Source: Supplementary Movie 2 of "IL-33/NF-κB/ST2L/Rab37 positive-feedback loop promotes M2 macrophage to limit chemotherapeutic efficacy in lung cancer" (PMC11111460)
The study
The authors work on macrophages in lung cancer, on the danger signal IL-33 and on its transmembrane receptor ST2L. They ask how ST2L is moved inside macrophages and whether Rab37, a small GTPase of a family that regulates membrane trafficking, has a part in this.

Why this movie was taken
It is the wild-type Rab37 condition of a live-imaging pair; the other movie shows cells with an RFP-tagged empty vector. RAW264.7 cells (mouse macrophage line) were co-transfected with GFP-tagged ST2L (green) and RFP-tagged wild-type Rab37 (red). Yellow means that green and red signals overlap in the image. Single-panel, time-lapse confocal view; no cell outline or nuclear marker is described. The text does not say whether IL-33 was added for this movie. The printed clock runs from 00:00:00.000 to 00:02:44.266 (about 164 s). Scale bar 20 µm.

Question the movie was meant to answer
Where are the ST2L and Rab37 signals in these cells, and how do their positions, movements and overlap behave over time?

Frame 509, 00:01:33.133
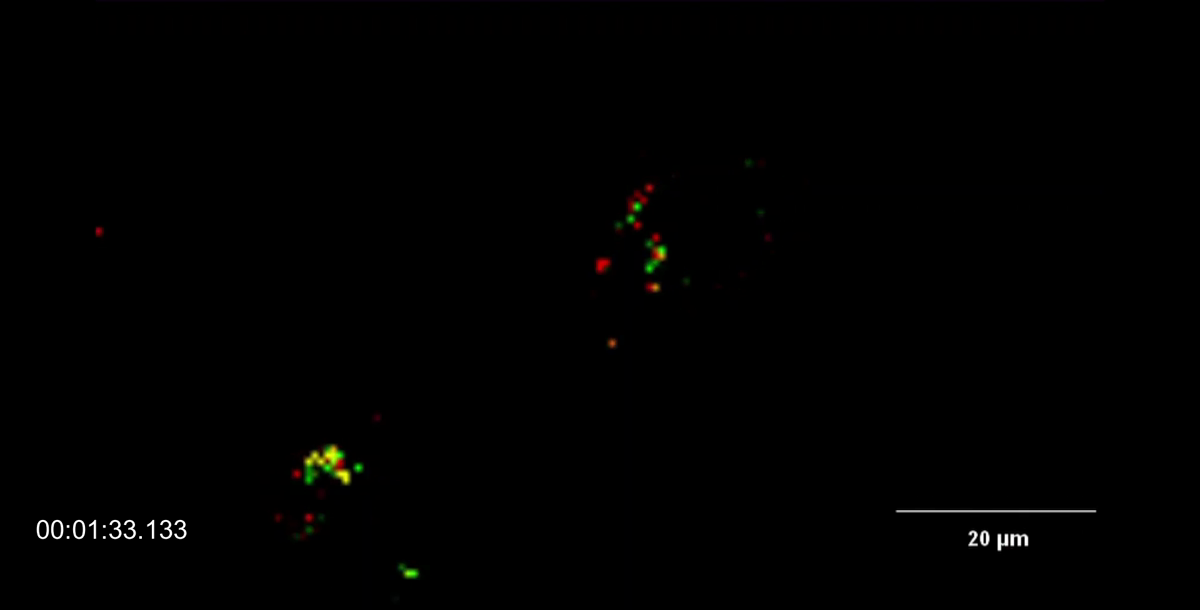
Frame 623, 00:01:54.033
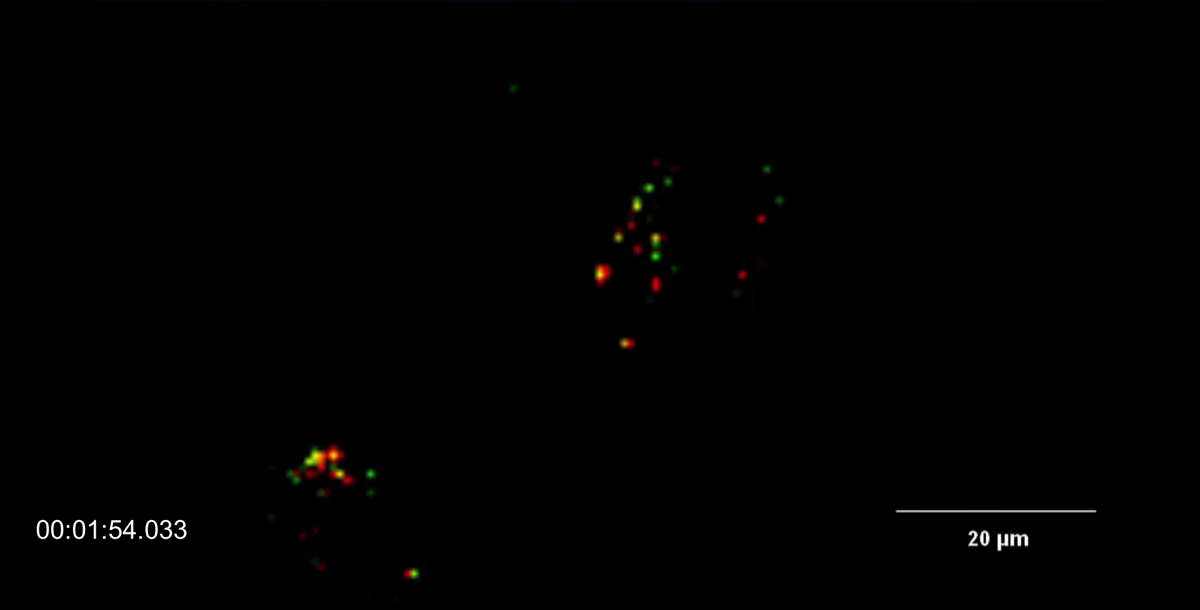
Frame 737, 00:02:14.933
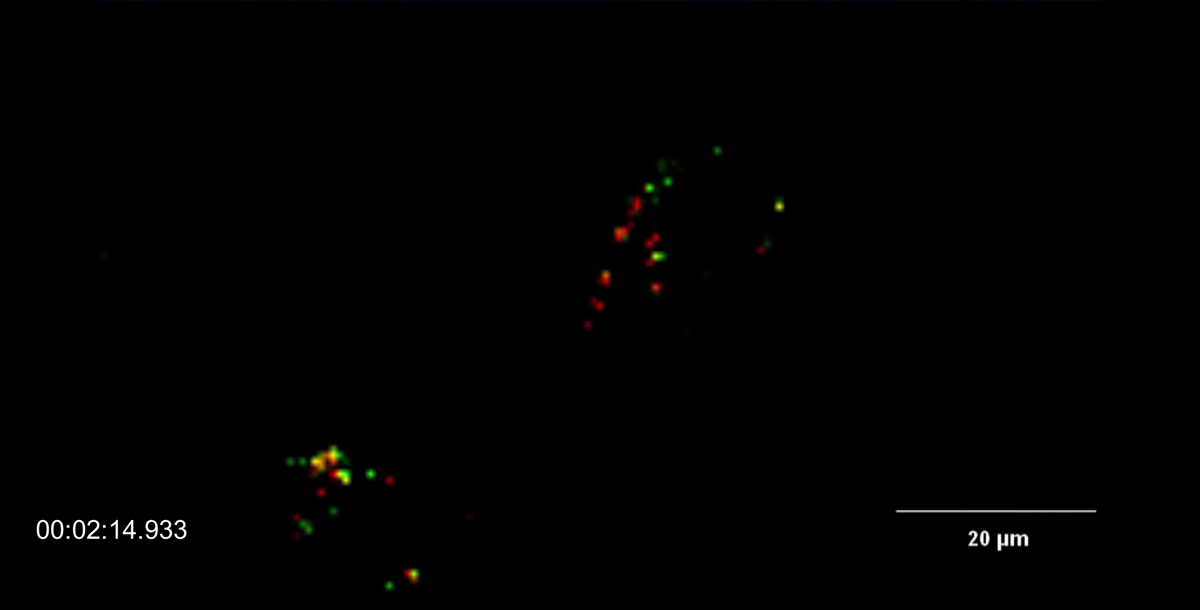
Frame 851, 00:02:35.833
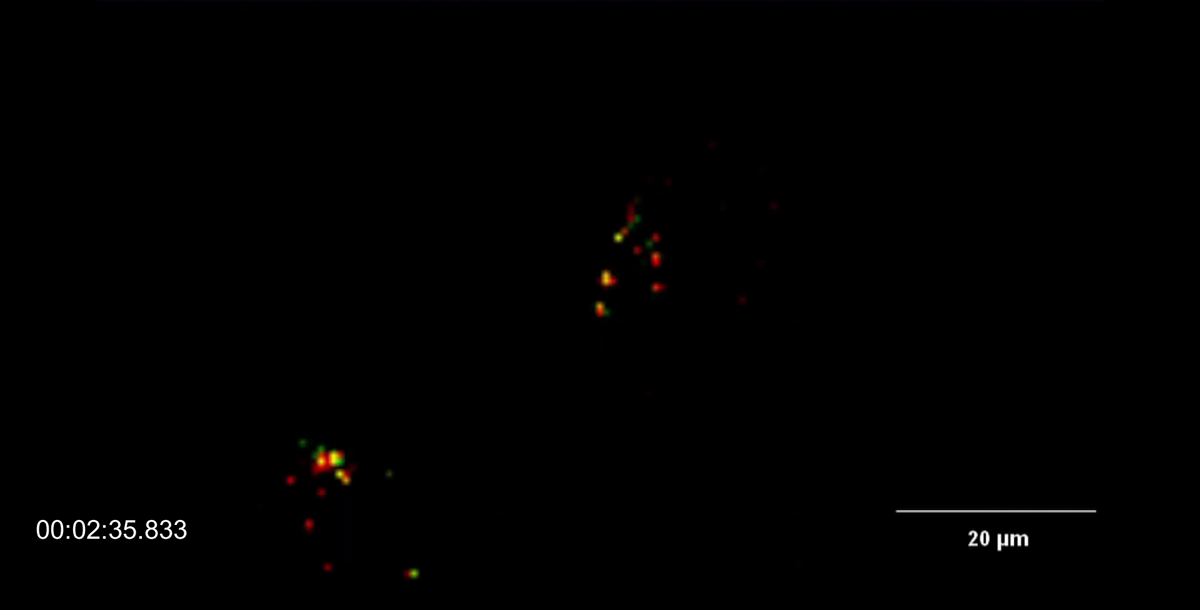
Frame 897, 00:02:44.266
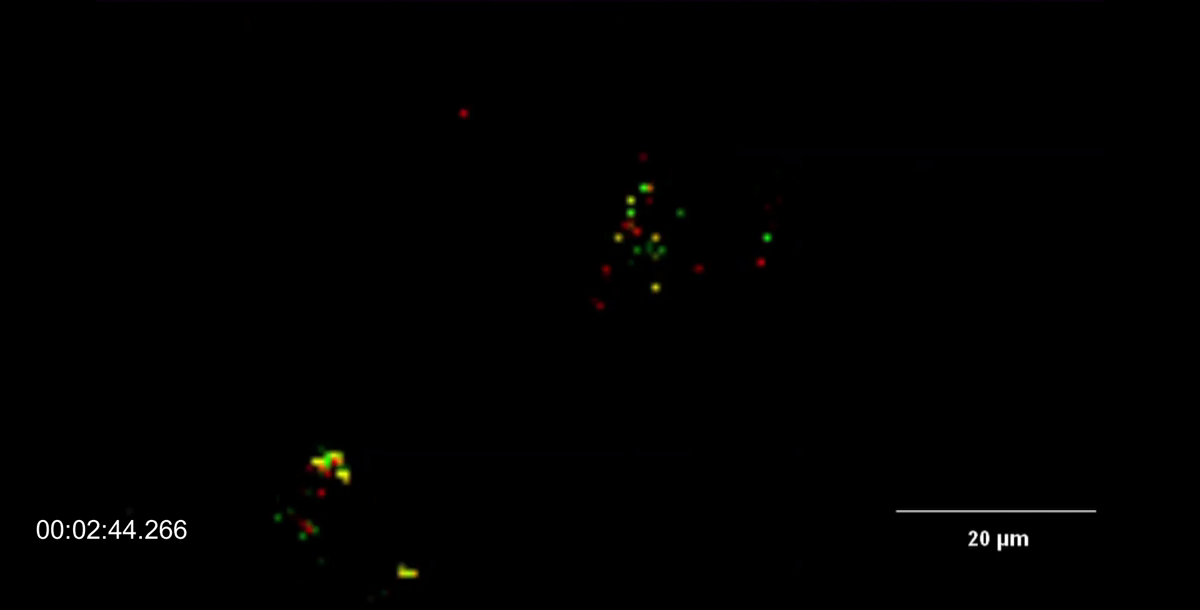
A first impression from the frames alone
The outer puncta may shift sideways together, as if a process or cell edge were swinging around the cell body. Seen: the notes treat the first site beyond the outermost punctum as fixed. Comparing sheets, it moves about 1.3 µm sideways toward the far-arc side and about 1 µm outward between frames 564 and 871. The outermost punctum barely moves sideways but creeps outward, and the two stay about 3 µm apart. The slow punctum, farther from the cell body, moves in the same sideways direction, by about 2 µm between frames 564 and 717. Sideways shift therefore seems to grow with distance from the near patch. Inference: the vesicles may be anchored in a structure that pivots or is pulled, such as a thin process or retracting edge, rather than being carried singly by motors. If so, shared displacement is weaker evidence that ST2L and Rab37 sit in one carrier, because neighbouring vesicles would be dragged along together.

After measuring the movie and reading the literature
Outer spots of one macrophage shift sideways together
In one cell, four fluorescent spots at the edge shift sideways the same way while spots near the cell centre stay put, and three of them then step back together, as if carried by a moving cell extension, although no extension is visible in the movie.

What cannot be tested comes first. No membrane or cytoskeleton marker exists for these frames, the control movie has no comparable outer file, and only one cell shows the effect. The shared shift is seen; the swinging structure is inferred.

The first reader's measurement holds in that cell. Images are 1.37 s apart on raw pixels of about 0.62 µm, so shifts are one to three pixels, but tracks over many images agree. The first site beyond the outermost punctum moves 1.32 µm sideways and 0.88 µm outward. The outermost punctum moves 0.44 and 0.94 µm, and the slow punctum 1.84 µm sideways. Near-patch sites move about 0.2 µm.

Three of three outer puncta in f555-713 reject no motion and pure translation, and fit a turn of 14±2.5 deg. The outermost punctum's 'outward creep' is mostly sideways relative to a pivot at the patch. In two later phases three of three again share a direction, the last reversed. Randomly directed moves fit as well in only 1.4-2.6% of trials. However, translation also fits those two phases. The reversal at f881-895 rests on three images, though body sites barely move in the same direction.

Several results go against a rigid swing. With the time trend removed, the slow and outermost puncta correlate at only 0.36, and their angle ratio is not 1 for any pivot tried. Frame-to-frame y steps of the outermost punctum and its neighbour do not correlate, and their slower link weakens without the reversal. Some unrelated control pairs also correlate. The slow punctum stays on one pixel row. One control-movie site drifts 0.9 µm. A process that bends, or partly separate transport, remains possible.

The source figure helps. Fig 2F stills match this cell at 21-50 s, DIC shows a left process, and the drawn edge puts the outermost punctum in its neck. But this precedes the swing, and the later sites seem to lie outside that edge.

For colocalisation, the first outer site was red-only in 9 of 10 detected images at u76-92 while the outermost punctum was mixed in 16 of 16, yet both moved in the same sense. In this pair, shared displacement did not require shared content. The paper does not rely on co-movement but on per cent yellow puncta and pull-down.

Sweeping processes are known, at similar rates, as are organelles moved by their supports. This is one instance of a known behaviour, useful as a caution.

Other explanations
1. Separate motor-driven vesicles, or the slow punctum following the edge: about 20%. For: one-row path, faster angle, weak detrended link. Against: same sense in 3 of 3 puncta in each phase and a joint step back.

2. Whole-cell rotation: about 8%. Against: in f555-713, adding two near-patch sites fits poorly (p 0.053), and the far-arc ring does not turn. For: adding them fits well in the two later phases (p 0.94, 0.99), because those sites lie near the pivot. Far-arc flicker makes that test weak.

3. Turnover of different vesicles at coarse pixel sites: about 10%. For: steps near one raw pixel; P1 gained green late. Against: long monotonic tracks and a shared step back.

4. Stage drift or decoding artefact: about 2%. Against: still reference sites. For: the control correlations in (d).

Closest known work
Nearest opened: PMC8960877, Leijnse 2022: filopodia rotate and sweep, 0.37±0.35 deg/s on glass; it cites macrophage filopodia sweeping at 1.2 rad/s. Same: sweeping about a base; our 0.35-0.46 deg/s (pivot 640,268) is in that range. Differs: actin-labelled filopodia, no vesicle cargo. Left as new: only that Rab37/ST2L puncta in one RAW264.7 cell appear to be carried this way.

PMC10008531 (opened): microtubules transmit lateral jitter to mitochondria; differs in organelle and scale. 
PMC3759922 (opened): trajectory correlation as evidence of interaction; the passages read deal with coincidental overlap, not a shared support. 
PMC3906151 (opened): directed subcortical vesicle transport in chromaffin cells, not swinging. 
PMC10585809 and PMC2910478 (abstract openings only): macrophage filopodial tip vesicles; lateral filopodium movement.

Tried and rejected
Stage drift. Pure translation: rejected in phase one only; it fits phases two and three. Detrended P0-slow link: not shown. P0-P2 and P1-P2 correlations were null or negative in y (-0.13 to -0.15 raw), but the P2 window was contaminated by P1. Control-pair correlations were not all null. EV repeat: too sparse. Far-arc ring: weak test. First array load failed for memory.

